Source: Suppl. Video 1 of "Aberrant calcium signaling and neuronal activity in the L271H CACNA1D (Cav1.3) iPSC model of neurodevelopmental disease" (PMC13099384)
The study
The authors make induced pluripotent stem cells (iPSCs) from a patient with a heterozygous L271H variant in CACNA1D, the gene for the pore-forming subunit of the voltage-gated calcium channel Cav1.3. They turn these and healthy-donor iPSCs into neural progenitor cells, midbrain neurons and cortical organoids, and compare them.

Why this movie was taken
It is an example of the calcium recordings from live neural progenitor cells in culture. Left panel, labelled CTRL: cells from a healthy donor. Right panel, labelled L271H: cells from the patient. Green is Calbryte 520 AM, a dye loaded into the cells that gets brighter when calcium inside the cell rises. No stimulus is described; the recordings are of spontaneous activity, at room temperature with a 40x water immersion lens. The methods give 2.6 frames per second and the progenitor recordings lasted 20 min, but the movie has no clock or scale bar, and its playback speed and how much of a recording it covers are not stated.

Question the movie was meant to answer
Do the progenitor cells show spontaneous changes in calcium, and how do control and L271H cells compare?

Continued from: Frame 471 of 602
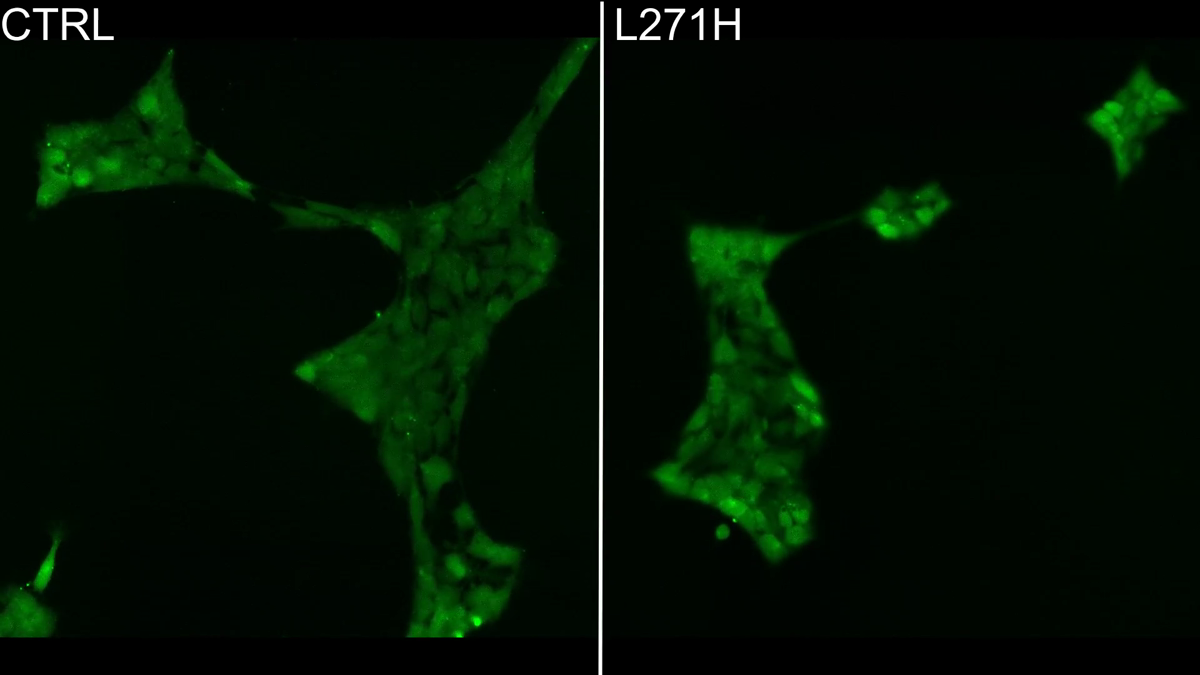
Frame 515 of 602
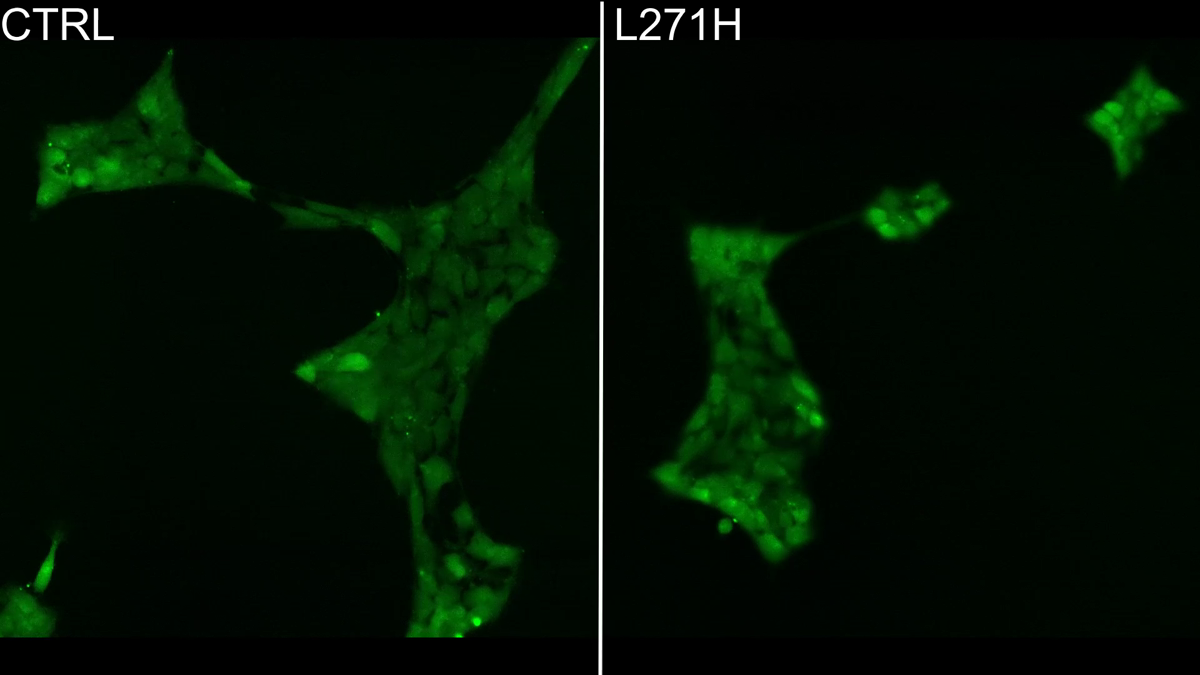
A control progenitor behind the tip of the main island starts a new spontaneous calcium rise, while L271H cells finish two plateaus and begin two rises. The control cell starts near frame 487 and nearly doubles by 515, so supply is exceeding clearance; its neighbours, including the constantly bright tip cell, do not follow. It lies beside the two cells that fired behind the tip early on but is a different cell, a rounded one that was dim then, so this corner of the island contains several excitable cells rather than one repeating cell.

The patient flank cell completes its recovery by about frame 490. The cell near the far lower corner holds its plateau until about 495 and then drops to rest by 507, a steeper fall than its rise, as if supply shut off while pumping continued. Outlines soften slightly over this stretch, but cells beside it do not drop with it, so focus does not explain the fall. On the same lower edge, near the pointed corner, another patient cell brightens from about 483 to a peak near 511, and the lower flank cell that fired earlier begins to rise again near 505.

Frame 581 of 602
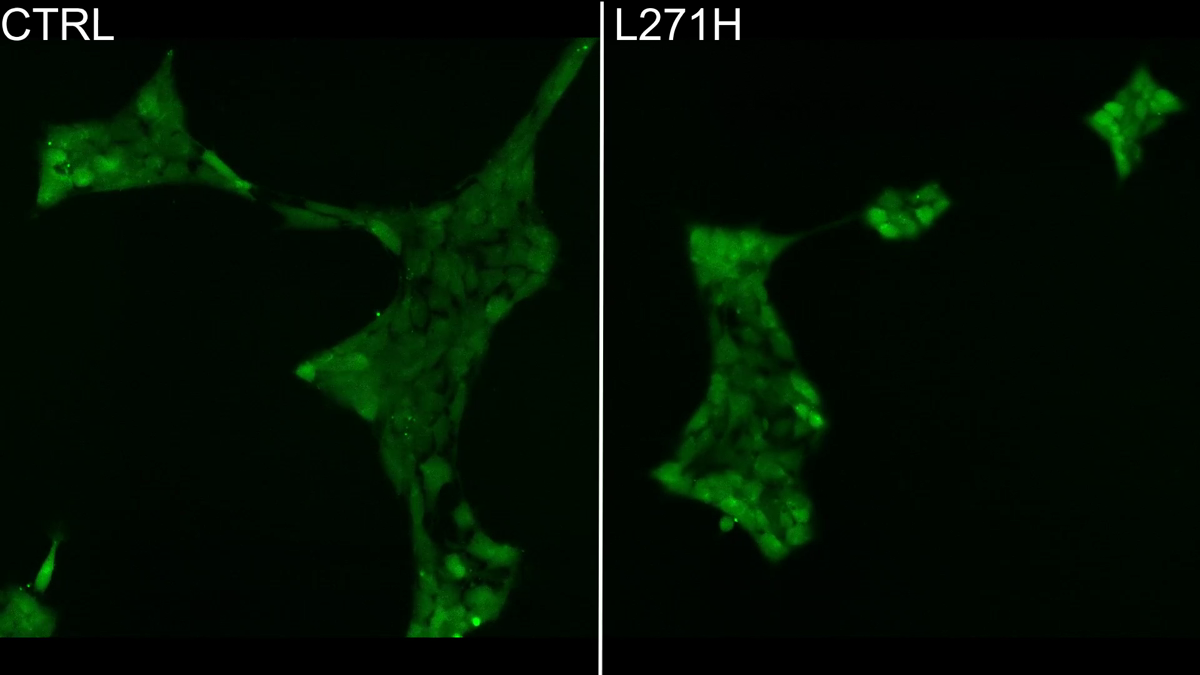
Progenitors of both genotypes complete calcium transients here. In the smaller control island, a cell at the outer margin rises in steps from about frame 517, peaks near 543 at more than twice rest, is half-recovered by 563 and close to rest by the end. It lies next to the marginal cell that fired earlier but is a different cell, since the earlier one stays dim. The cell behind the main island's tip climbs until about frame 553, then drops steeply and is mostly recovered by 575, suggesting that supply shut off while pumping continued. A spindle-shaped control cell on the bridge also rises by about half and stays high.

Two L271H cells fire clear, brief transients. One in the island's narrow middle more than doubles by frame 533 and is nearly back by 557; it sits where a brief rise occurred near frame 363, so probably the same cell fired twice. Another, just below the island's packed top, rises by about four fifths within roughly 10 frames, peaks near 563 and is mostly recovered by 575. The lower flank cell holds a weaker plateau until about 575. Neighbours of the two brief events stay level, so refocusing does not explain them. Activity is again mostly single-cell in both genotypes.

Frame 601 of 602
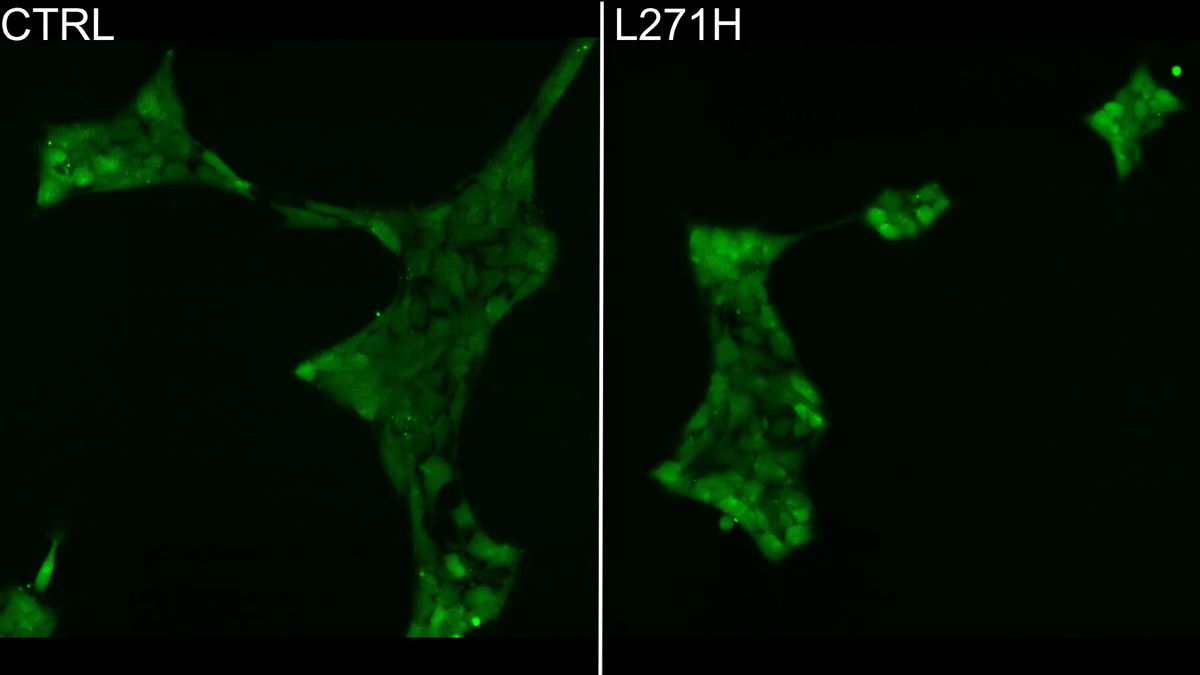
Two adjacent L271H progenitors in the packed top of the main island raise their calcium at the end, while control cells settle near rest. One brightens from about frame 579 and peaks near 587; the cell beside it peaks near 595, about two thirds above rest, and is still high at frame 601. Patient outlines sharpen too, but other cells at the top change much less. The second lies where the island's top fired twice before. The control cells behind the main island's tip and at the smaller island's margin do not refire, and the bridge cell is recovering.

The intensely bright round body beside the far patient cluster is not a calcium transient: it enters by about frame 585 and drifts while the attached cells hold steady, so it is probably a detached cell or dye-retaining fragment.

Across the movie, both genotypes produce intermittent spontaneous rises, brief or prolonged, mostly in single cells and without waves. Each panel shows about twenty clear events, in a patient field with roughly 60% of the control cell-covered area. Focus drift and the choice of threshold shift that balance, and one field each, without Cav1.3 block, cannot rank the genotypes or identify the calcium source.

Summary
Neural progenitors keep cytosolic calcium low by pumping it into the ER and out of the cell. A spontaneous rise occurs when entry or ER release briefly outpaces those pumps, and Calbryte reports the balance.

Two control cells were mid-transient at frame 1. Before frame 125, new rises came from control cells in the smaller island (peak 29), behind the main tip (61) and at the smaller island's margin (about 120), and from L271H cells in the island's top (27) and lower half (95). The largest and longest rises came next: a control upper-island cell (about 215–290), two adjacent L271H lower-edge cells (from 207 and 235; the second held to about 320), and the control marginal cell again (about 317–460). From 355 to 515, L271H cells in the narrow middle, top corner, flank, far cluster and lower edge fired, as did several control cells. Late rises included control cells behind the tip (487–580) and at the smaller island's margin (517–575), and L271H cells in the narrow middle (533), below the top (563) and in the top itself (from 579). No rise became a wave.

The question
The movie answers the first half clearly: progenitors of both genotypes show spontaneous, reversible calcium rises throughout. Similar activity occurs in another human midbrain stem cell line, where stores and external calcium both supply it (PMC5671755). The comparison is answered only partly. About 20 clear rises are visible in each panel. Counting automatically at a moderate threshold gives about 24 in control and 16 in L271H, or about 3.5 and 3.9 per equal cell-covered area; the strongest rises lean slightly toward control and the count depends on the threshold. Brief transients and plateaus occur in both. With one field each, patient focus drift, no clock, a display that saturates, no resting-calcium calibration and no Cav1.3 block, the movie shows no clear genotype difference in rate and cannot exclude one, or say which channel supplies the calcium.

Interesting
Individual cells fire repeatedly in both genotypes. In control, the smaller island's marginal cell (near 120, then 317–460), its apex cell (327, 453) and the rounded upper-island cell (215–290, 405–469) repeat; L271H repeats occur in the lower flank cell (393, then 507–585) and probably the narrow middle (363, 533). A few progenitors may be more excitable, perhaps through cell-cycle stage or position. Confidence is high that cells repeat and low for the cause. Single-cell tracking with a cell-cycle reporter would test this.

Adjacent cells sometimes rose in sequence: behind the control tip (early on), and in L271H on the lower edge (207, 235), at the lower corner (411, 431) and in the top (579 onward). This looks like gap-junction or ATP signalling, but shuffling event times within each panel gives about as many close pairs by chance (3 observed against about 2 in control, 5 against about 5 in L271H). Coincidence is therefore enough here. Longer recordings, then blocking gap junctions or purinergic receptors, would decide.

Some plateaus ended abruptly, in the control cell behind the tip (after 553) and in an L271H lower-corner cell (after 495). Calcium supply may switch off suddenly, by channel closure or the end of ER release. Confidence is high for the plateaus and low for the cause. Remove external calcium, or block L-type channels, IP3 receptors or store-operated entry, during a plateau; confirm Cav1.3's part by knockdown and correction of the variant.

